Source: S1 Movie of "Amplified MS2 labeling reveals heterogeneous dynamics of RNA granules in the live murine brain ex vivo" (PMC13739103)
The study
The authors build a brighter MS2 reporter, the MS2 capsid protein (MCP) fused to four tandem superfolder GFPs (MCP-4×sfGFP), and use it to image Actb (β-actin) mRNA by two-photon microscopy in fresh, acute mouse brain slices.

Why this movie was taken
It is part of the first description of the reporter in tissue. The mouse is Actb MBS/MBS: both Actb alleles carry 24 MS2 binding sites in the 3' UTR. The reporter was delivered by AAV injected into the hippocampus; from the text it appears to be the Cre-independent version driven by the UbC promoter, not restricted to one cell type. No drug is mentioned. Single greyscale panel: brightness is GFP fluorescence, from reporter bound to Actb mRNA and also from unbound reporter. There is no separate marker for nuclei, organelles or cell type. 300 frames cover 405 s, about 1.35 s apart; playback is 30× speed. No scale bar or clock is visible in the frames supplied.

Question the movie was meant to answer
Where is the labelled signal in the cells of live tissue, and how does it behave over several minutes?

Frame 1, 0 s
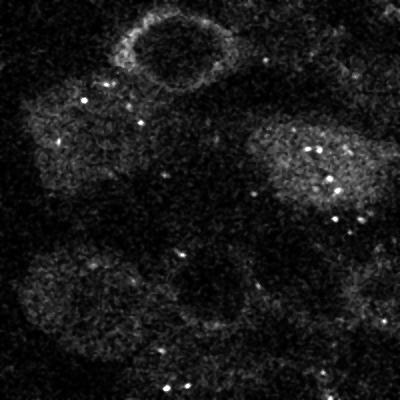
Hippocampal cells in this living slice transcribe Actb mRNA from two tagged alleles and export it to the cytoplasm, where it supplies β-actin for the cytoskeleton. In cultured hippocampal neurons, some of it travels along microtubules into dendrites as RNA-protein particles that alternate runs and rests (PMC10946522). Each MS2 stem-loop binds an MCP dimer, so 24 sites can gather many sfGFPs onto one mRNA, which should stand out as a spot above unbound reporter. The movie asks where such spots lie and whether they diffuse, travel or stay put.

At the start, several cell bodies express the reporter at different levels, as expected from uneven AAV delivery. One holds it in a cytoplasmic ring around a dark centre, almost certainly the nucleus, so little reporter is nuclear there; the large fusion protein probably enters poorly or leaves with exported RNA. Other somata look diffusely filled, either because the optical section grazes cytoplasm or because reporter also occupies their nuclei. Discrete puncta sit within the brightest soma, around the periphery of the upper-left soma, and in darker areas whose cells cannot yet be outlined. They could be Actb particles, clusters of several mRNAs, transcription sites if nuclear, or reporter aggregates and autofluorescent lysosomes. One frame cannot separate these or show motion.

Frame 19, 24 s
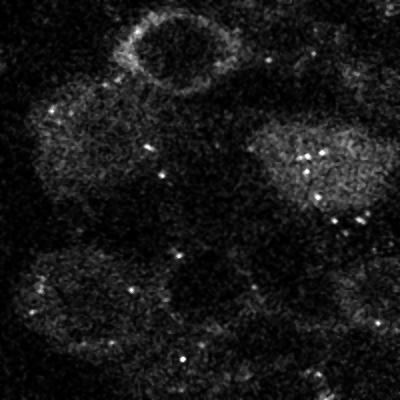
The system now splits into a wandering and a stationary population of puncta. In the filled somata the particles wander: about half are found again within a tenth of a soma width one frame (1.35 s) later, yet the whole arrangement is rebuilt every several seconds. In the brightest soma, one can be followed from about 9 to 22 s within a small territory. This fits Actb particles diffusing through crowded cytoplasm and in and out of the thin optical section; no steady directed run is evident. They shift too much for transcription sites, which chromatin would hold nearly still.

In the dim lower soma, the changing puncta keep to the periphery, as expected for cytoplasmic mRNA around a nucleus. The gap between the upper-left and brightest somata is itself a very dim cell: over these 24 s, faint cytoplasm surrounds a darker, rounded nucleus. Its mobile puncta lie in that cytoplasm rather than in processes between cells.

Just outside the brightest soma, a small cluster of puncta stays in place, as do spots beside the dark nucleus of a cell in the lower group, apart from slight shared drift. These may be Actb mRNAs anchored or confined in cytoplasm or processes, but immobile aggregates or autofluorescent lysosomes would look the same. The ring cell still excludes reporter from its nucleus.

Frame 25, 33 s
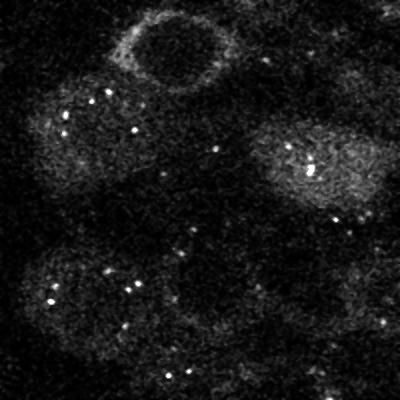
In the brightest soma, the particles keep shuffling: between two and seven puncta show at a time, and for these seconds most lie in one half of the cell body. They occupied more of the soma earlier, so this is better read as a passing distribution of a few diffusing particles than as a fixed pocket. They shift too far between frames for transcription sites, which chromatin would hold nearly still. The soma shows no darker centre, unlike its neighbours, so the section probably grazes cytoplasm above or below the nucleus.

The upper-left soma's puncta vary between three and six from frame to frame, best explained by particles crossing the optical section rather than new RNA being made; they keep to a band around a particle-free centre. In the dim lower soma, puncta likewise surround an emptier centre.

In the very dim soma between the upper-left and brightest cells, one punctum stays along the side of the nucleus facing the brightest soma from about 26 to 33 s, shifting by small steps. That is local movement within perinuclear cytoplasm, so a transport step along a process is not needed. The cluster just outside the brightest soma stays put.

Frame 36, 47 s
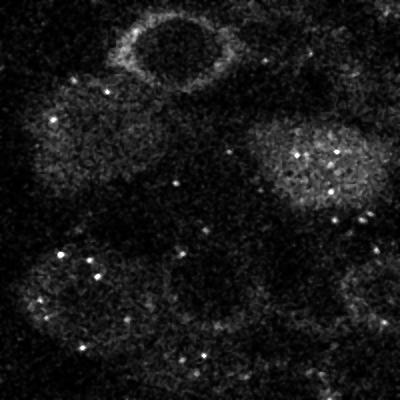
The mobile particles in the brightest soma now explore more of the cell. Close neighbours at 33 and 41 s have separated by 45 s, when several puncta spread through the middle of the soma and into the half that was sparse before. This argues against a fixed pocket. They still mostly avoid the left pole, where diffuse reporter is present but dimmer, perhaps because there the section only catches glow from cytoplasm above or below it.

In the dim lower soma, puncta form an arc along its upper side at 45 s, then surround a largely empty centre, supporting perinuclear cytoplasm. The upper-left soma drops from about eight puncta at 38 s to one at 45 s; loss this fast is more likely particles leaving focus than mRNA decay. Neither soma shows puncta over its nucleus, so no bright transcription site is in focus there.

In the very dim soma between them, one punctum lingers on each side of the nucleus, shifting back and forth and sometimes vanishing briefly. If each is one particle, this suggests diffusion within a thin perinuclear shell. The cluster beside the brightest soma stays put, so the immobile population persists.

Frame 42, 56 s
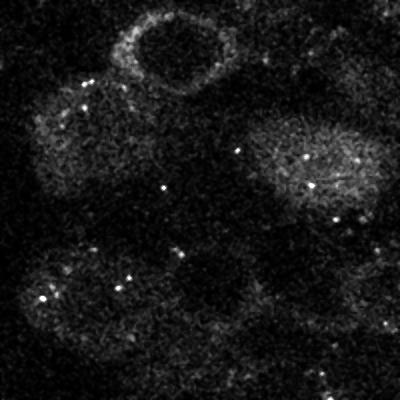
The particles in the upper-left soma now look slow and locally confined: several hold an arc along the cell's upper and left edge from 49 to 53 s, shifting only slightly, and part of the arc then rearranges. Those in the lower soma and the brightest soma move more, and about equally. In the lower soma one peripheral punctum still lingers for several seconds, and a pair at the far side stays close together until a third joins by 56 s. Slow and fast particles are therefore mixed within cells, so there is no need to place the brightest soma's particles in a different, freer compartment.

If these are Actb particles, ribosomes, crowded perinuclear cytoplasm or cytoskeleton may restrain some of them. In fibroblasts, β-actin mRNA shows a slower and a faster population, and puromycin, which strips ribosomes, shifts most of it to the faster one (PMC4764586).

In the very dim soma between the cells, two puncta shift slightly in opposite directions, so shared tissue drift cannot explain both. The cluster outside the brightest soma stays put, and the ring cell's nucleus still excludes reporter.

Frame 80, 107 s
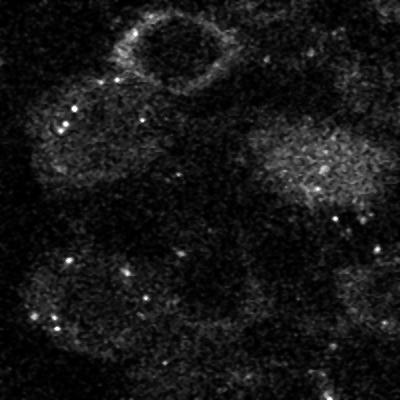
The particles in the lower soma now map out a cytoplasmic shell: from 81 s onward they sit along the upper, left and lower sides in changing numbers and places, while the centre stays almost free of them. This is the strongest support yet for mRNA moving in cytoplasm around a nucleus.

The brightest soma swings from about seven puncta to two faint ones at 107 s. The sharpest stationary spot beside it does not dim, so particles are probably leaving the thin section rather than the tissue shifting focus. One punctum sits at that soma's right edge from about 62 to 83 s, held there or confined. Particles therefore do reach that rim, which further weakens a nuclear reading.

In the very dim soma next to it, the two wandering puncta fade by 81 s, and puncta return near the same places, on both sides of its nucleus, by 99 s. Particles moving in and out of focus within a thin perinuclear shell would explain this, though replacements are possible. Several stationary spots persist, as anchored RNA or aggregates would, but a companion in the cluster beside the brightest soma has lost almost half its brightness, while another stationary spot nearby has brightened. Bleaching alone would not do both.

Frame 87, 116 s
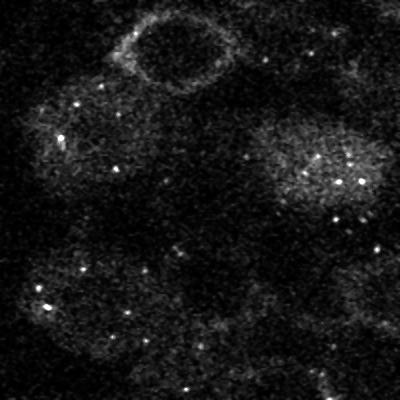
The particles in the upper-left soma can meet and stay together for several seconds. Two neighbours touch by 108 s, form one elongated spot at 110 to 111 s, and give way to spaced spots by 114 s. Two Actb particles held in the same crowded patch of cytoplasm, or briefly tethered to one structure, would do this. Chance overlap within the section's depth would too, so I would not call it assembly of an RNA granule.

The brightest soma regains about five puncta between 107 and 108 s. RNA synthesis could hardly supply complete, labelled particles that fast, so this strengthens the idea that they move in and out of focus.

In the lower soma, several puncta now lie on the right and lower sides as well as the left, extending the cytoplasmic shell around its emptier centre.

In the very dim soma, one punctum moves back and forth within a small territory on the side of its nucleus nearest the upper-left soma, consistent with diffusion in a narrow band of cytoplasm. The cluster beside the brightest soma keeps its position.

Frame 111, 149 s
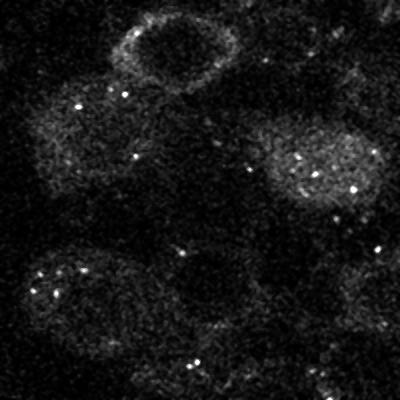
The particles in the upper-left soma can stay put for many seconds: three hold nearly the same places along its edge from 116 to about 130 s. Two have faded by 138 s, but the one at the lower edge can be followed as it works its way along the edge toward the brightest soma by about 141 s and partly back by 149 s. Restraint is therefore temporary, and a held particle can move again. The lower soma fills its shell unevenly. Puncta keep returning to its left pole, with about five gathered there by 149 s, while those on the right come and go. Diffuse reporter is also brighter at that pole, so a thicker pocket of cytoplasm may explain much of this.

The ring cell's cytoplasmic ring still holds its fixed punctum, present since the first seconds, a candidate for anchored RNA or a lysosome.

In the very dim soma, a punctum travels around the upper side of the nucleus toward the brightest soma, covering about a third of a soma width between about 118 and 131 s and then lingering. If it is one particle, the distance is within what the same cell's back-and-forth steps could produce by chance, so directed transport need not be invoked. A neighbour at the side facing the brightest soma stays confined.

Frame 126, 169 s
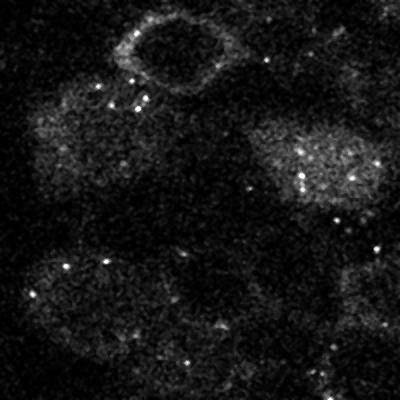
The particles in the brightest soma pause and then move on. One bright punctum near the cell's lower edge keeps almost the same place from about 149 to 156 s, while its neighbours rearrange, and then shifts stepwise toward the middle of the soma by 162 s. Brief binding to cytoskeleton or polysomes, then release, would do this, though a series of particles visiting one site is possible. At 163 s a faint streak crosses the soma's other half, perhaps a particle smeared by moving during the scan.

In the upper-left soma, the wandering punctum settles again near the lower edge from 152 s onward, dimming by 165 s, while five gather near the ring cell by 169 s, probably by moving into focus.

The lower soma's puncta spread from the left pole, weakening the idea of a lasting store there. A punctum at 163 s lies in the cytoplasm just right of the nucleus, not over it; one at the nuclear edge at 166 s is a rare exception. The sharpest stationary spot beside the brightest soma persists, but its three companions have faded to about half their first brightness or less.

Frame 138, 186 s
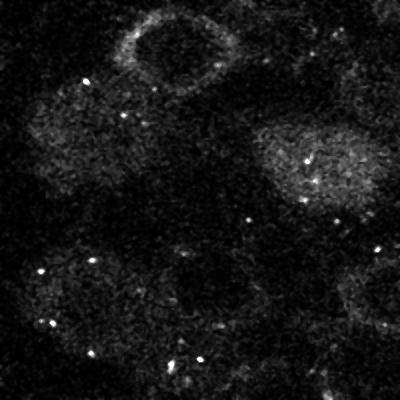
The lower soma's particles mix two behaviours in one cytoplasm: most relocate between frames, while a few linger. Three line up near its left side at 172 s and that row is gone by 173 s, whereas a punctum at its lower left wanders in a small territory from 176 to 185 s. Actb mRNA that diffuses and briefly binds polysomes or cytoskeleton could alternate this way. Puncta also recur right of centre from 172 to 180 s, in cytoplasm beside the nucleus, so the shell is broad on that side but the nucleus itself stays almost empty.

In the upper-left soma, the group of five near the ring cell has mostly gone by 172 s, a passing gathering rather than a lasting assembly. Another row lies above the nucleus at 180 s, and one punctum persists near the upper edge to 186 s.

In the very dim soma, a punctum moves step by step down the side facing the brightest soma, toward the lower cells, from about 160 to 187 s, following the outline of the nucleus. If it is one particle, it has left the small territory seen there earlier. Diffusion in a curved shell of cytoplasm could do this without motors. The sharpest stationary spots persist.

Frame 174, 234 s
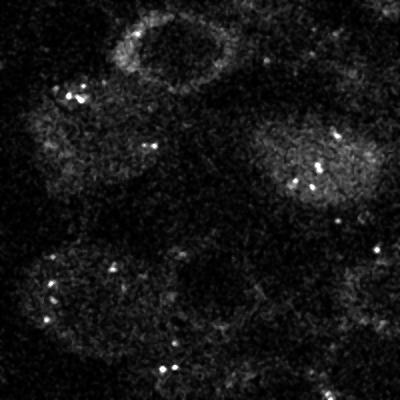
The upper-left soma keeps drawing particles to two parts of its periphery. Its upper pole holds one to three puncta from 194 to 226 s and about five by 234 s. At the left edge, one punctum is held almost motionless from 191 to 203 s. By 208 s a punctum lies nearer the lower left, and from there one moves back up along the edge, still faintly present at 234 s. If it is the same particle, tight binding gave way to slow wandering; a replacement is possible.

The lower soma's particles return to its left side, four in a column by 234 s, after lying mainly along the upper edge at 210 s. The left side also holds the most diffuse reporter, so more cytoplasm in the section, rather than a special binding site, may explain much of this preference.

The brightest soma thins to two faint puncta at 226 s and regains about five by 234 s, again fitting movement through the section.

Below the lower soma, bright puncta rearrange through another dim cell body, which shows no particle-free centre and is probably grazed off its nucleus. If they are Actb particles, little free reporter is needed to label them. The sharpest stationary spots persist, while the fainter members of the cluster beside the brightest soma keep fading.

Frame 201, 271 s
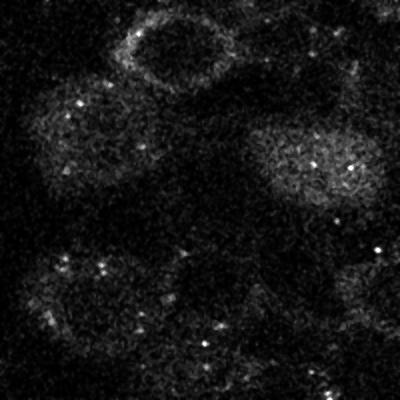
The lower soma's particles keep favouring its left side: some lie there in every sample, from four at 241 s to three packed together at 265 s, though the arrangement changes each time. Diffuse reporter is also strongest there, so a deeper pocket of cytoplasm is the simplest reason, with short-lived binding to polysomes or cytoskeleton also possible. The tight trio has separated by the next frames and a dim, elongated patch lies nearby at 271 s, so it was no stable granule.

The upper-left soma shows almost no puncta at 252 s, yet about four are in view one frame later, at 253 s. So quick a return means that particles had slipped out of the section, not that they had been lost. The brightest soma holds three bright particles at 252 s, so this was not a field-wide loss of labelling.

In the brightest soma, a punctum near the lower right stays near one place from about 241 to 252 s, another pause if it is one particle. Spots in the thin cytoplasm around the dark nucleus of the neighbouring lower cell still hold position, varying only in brightness.

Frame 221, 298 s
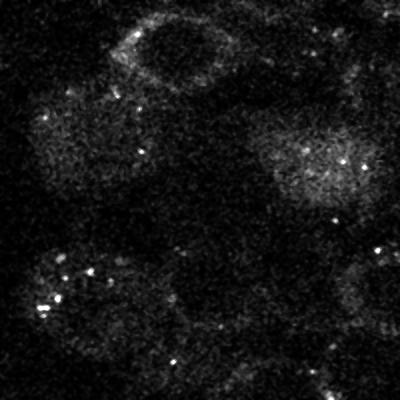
The lower soma's particles now crowd its left and upper-left side more densely than before: the cell shows about eight puncta per frame from 271 s, against about five earlier. They form a row of about six along the edge of the nucleus at 280 s, break into smaller groups by 284 to 289 s, and number about seven by 298 s, while few appear on the right. The positions change each time, so particles keep returning to or staying near this region without being fixed there. Diffuse reporter on that side has not risen, so a deeper pocket of cytoplasm does not explain the extra puncta. Short binding to polysomes or cytoskeleton could, as could a chance run of arrivals in the section.

In the upper-left soma, puncta sit along the edge facing the ring cell in every sample from 275 s, with three close together at 294 s, while the lower half is nearly free of them after 275 s. I called the earlier gathering near the ring cell passing; this recurrence suggests a revisited region.

The brightest soma keeps reshuffling two to four puncta. One stationary spot beside it persists, but its companions are now barely visible.

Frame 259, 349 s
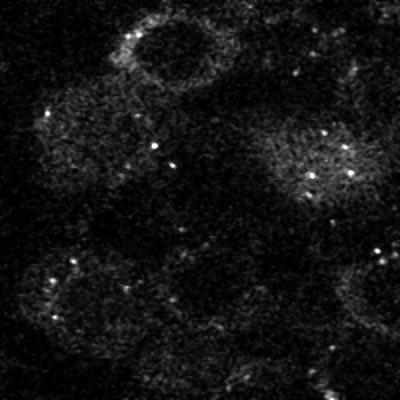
The lower soma's particles thin out from their crowded left side within seconds, which argues against a stable assembly. The roughly seven puncta of 298 s fall to about four by 306 s, with two or three still on the left, and later spread along the lower-left and right sides. By 341 s the left holds only faint spots, while brighter ones lie above and below the nucleus; by 349 s several have returned to the left. The region is probably favoured only intermittently, by short binding or by exchange with the section.

The upper-left soma's occupancy shifts too. The edge facing the ring cell gathers about three puncta at 316 s and then largely empties. From 316 s, most samples have a punctum at the edge facing the brightest soma, shifting back and forth, as a locally confined particle or successive visitors would.

The ring cell's cytoplasmic punctum still holds its place, and a second, fainter stationary one lies beside it. In the very dim soma, a punctum is in view by 306 s and stays near one place on the lower left of its nucleus until about 331 s, confined in perinuclear cytoplasm. Above the brightest soma, a stationary elongated patch is slowly sharpening into a spot. The brightest soma still reshuffles.

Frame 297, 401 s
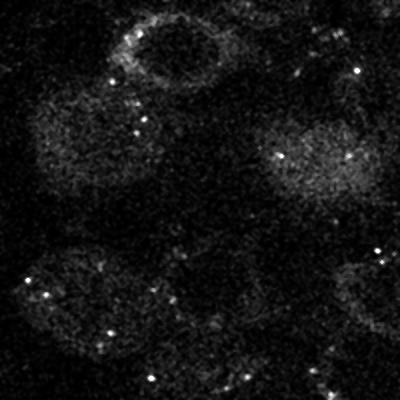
The system keeps a stationary and a reshuffling population to the end. Above the brightest soma, the elongated patch that had been sharpening becomes a bright punctum by 358 s and keeps brightening in place to 401 s. So gradual a rise fits a fixed structure drifting into focus, or slow accumulation, better than sudden capture of one mobile mRNA. Spots on the other side of that soma have faded meanwhile, again as slow focal drift would produce.

The lower soma's left side again holds particles in every sample, from about six at 375 s to one at 383 s and four in two tight pairs at 393 s. Such swings favour short binding or exchange with the section over a lasting store.

The upper-left soma is almost empty for one frame near 357 s, having lost the punctum that lingered at its edge facing the brightest soma. A bright one is back near its upper edge by 359 s and lingers there to about 368 s. Particles keep appearing at or near the edge facing the ring cell, supporting a revisited region there.

The brightest soma keeps reshuffling one to four puncta. Of the cluster beside it, only one dimmed spot remains clear. The ring-cell punctum persists, though anchored RNA still cannot be told from aggregates.

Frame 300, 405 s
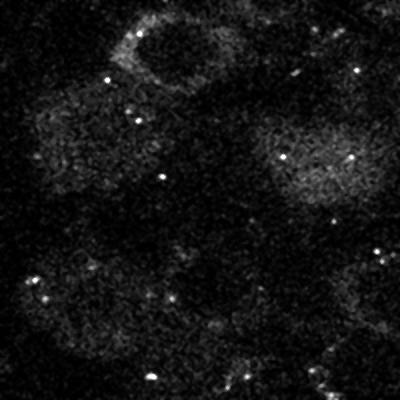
Over these last four seconds the two populations persist, and the mobile particles move on two timescales. In the brightest soma, two puncta shift only slightly from frame to frame, so they are probably the same particles, moving slowly or briefly held.

The lower soma's particles turn over faster. One near its lower side moves, fades and is gone by 405 s, while others at its upper and right sides brighten at 404 s and dim one frame later. Passage through the thin section explains this better than synthesis or decay. Its left side still holds three or so.

In the very dim soma, a punctum becomes bright in the last frame on the side of its nucleus nearest the upper-left soma. A much fainter one lay close by a frame earlier, so it has probably just moved into focus. The stationary spots, including the late one above the brightest soma, hold their places. The movie therefore supports mixed mobility in perinuclear cytoplasm, with brief restraint, but shows no clear sustained directed transport.

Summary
Hippocampal cells export tagged Actb mRNA to supply β-actin, and MCP-4×sfGFP bound to its stem-loops should make each particle a punctum above free reporter. The mobile puncta lie almost entirely in the cytoplasm of somata. In the upper-left and lower somata, and in a very dim soma between the upper-left and brightest cells, they form a shell around a nearly particle-free nucleus; in the brightest soma and a dim one below, they fill the section, which probably grazes cytoplasm off the nucleus. From 0 s the ring cell keeps reporter out of its nucleus. Mobile particles shift by roughly a twentieth of a soma width per 1.35 s frame, with pauses of seconds to tens of seconds, as in the brightest soma at 62 to 83 s and the upper-left soma at 191 to 203 s. Rapid swings in puncta number fit movement through the thin section better than synthesis or decay. The lower soma crowds its left side at 271 to 298 s, then thins within seconds. A stationary population persists outside most somata, but its members change: beside the brightest soma one spot remains to 405 s while its neighbours fade, and others elsewhere brighten.

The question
The movie answers much of this. The labelled signal is diffuse in cell bodies and punctate in their cytoplasm. Free reporter is largely kept out of the ring cell's nucleus, less clearly so in the upper-left and lower cells, where the nuclear area is dimmer but not dark. Puncta almost never lie over those nuclei, about 1 to 2% of the cytoplasmic density, so no persistent bright transcription site is seen there. Particles wander locally and turn over through the section; several stationary spots stay near one place for minutes. The movement toward the brightest soma at 118 to 149 s runs around the nucleus of the dim soma and is no more than its random steps could produce, so I saw no clear sustained directed run. What the stationary spots belong to stays uncertain, and nothing here proves that each punctum is Actb mRNA.

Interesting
1. The ring cell has the brightest cytoplasmic reporter but no bright mobile puncta, only stationary ones, whereas neighbours each show about five. Puncta as bright as those in the brightest soma would have stood out against its cytoplasm, so free reporter does not simply hide them. It may hold less Actb mRNA or be another cell type. The contrast is clear, the cause uncertain. Actb smFISH with cell-type markers would test this.

2. The lower soma's left side is repeatedly repopulated. Over the whole movie, puncta there scale with diffuse reporter, so more cytoplasm in the section explains the general preference. The crowding at 271 to 298 s came without a rise in diffuse reporter; local binding to polysomes or cytoskeleton, or chance, could explain it. My confidence is high for the recurrence, low for the mechanism. Fast volumetric tracking, with puromycin or cytoskeletal drugs, would help.

3. Stationary spots change slowly in opposite directions: several beside the brightest soma and one beside the ring cell fade, while one above the brightest soma and one near the right-hand cell brighten two- to five-fold in place. Bleaching alone cannot do both. Slow focal drift is the simplest cause; release and accumulation of anchored mRNA remain possible. Autofluorescent lysosomes are a real alternative, since they occur in mouse brain from about three months of age (PMC10067636). Reporter-expressing mice without MS2 sites would reveal aggregates or autofluorescence; fixed slices would measure bleaching and drift.

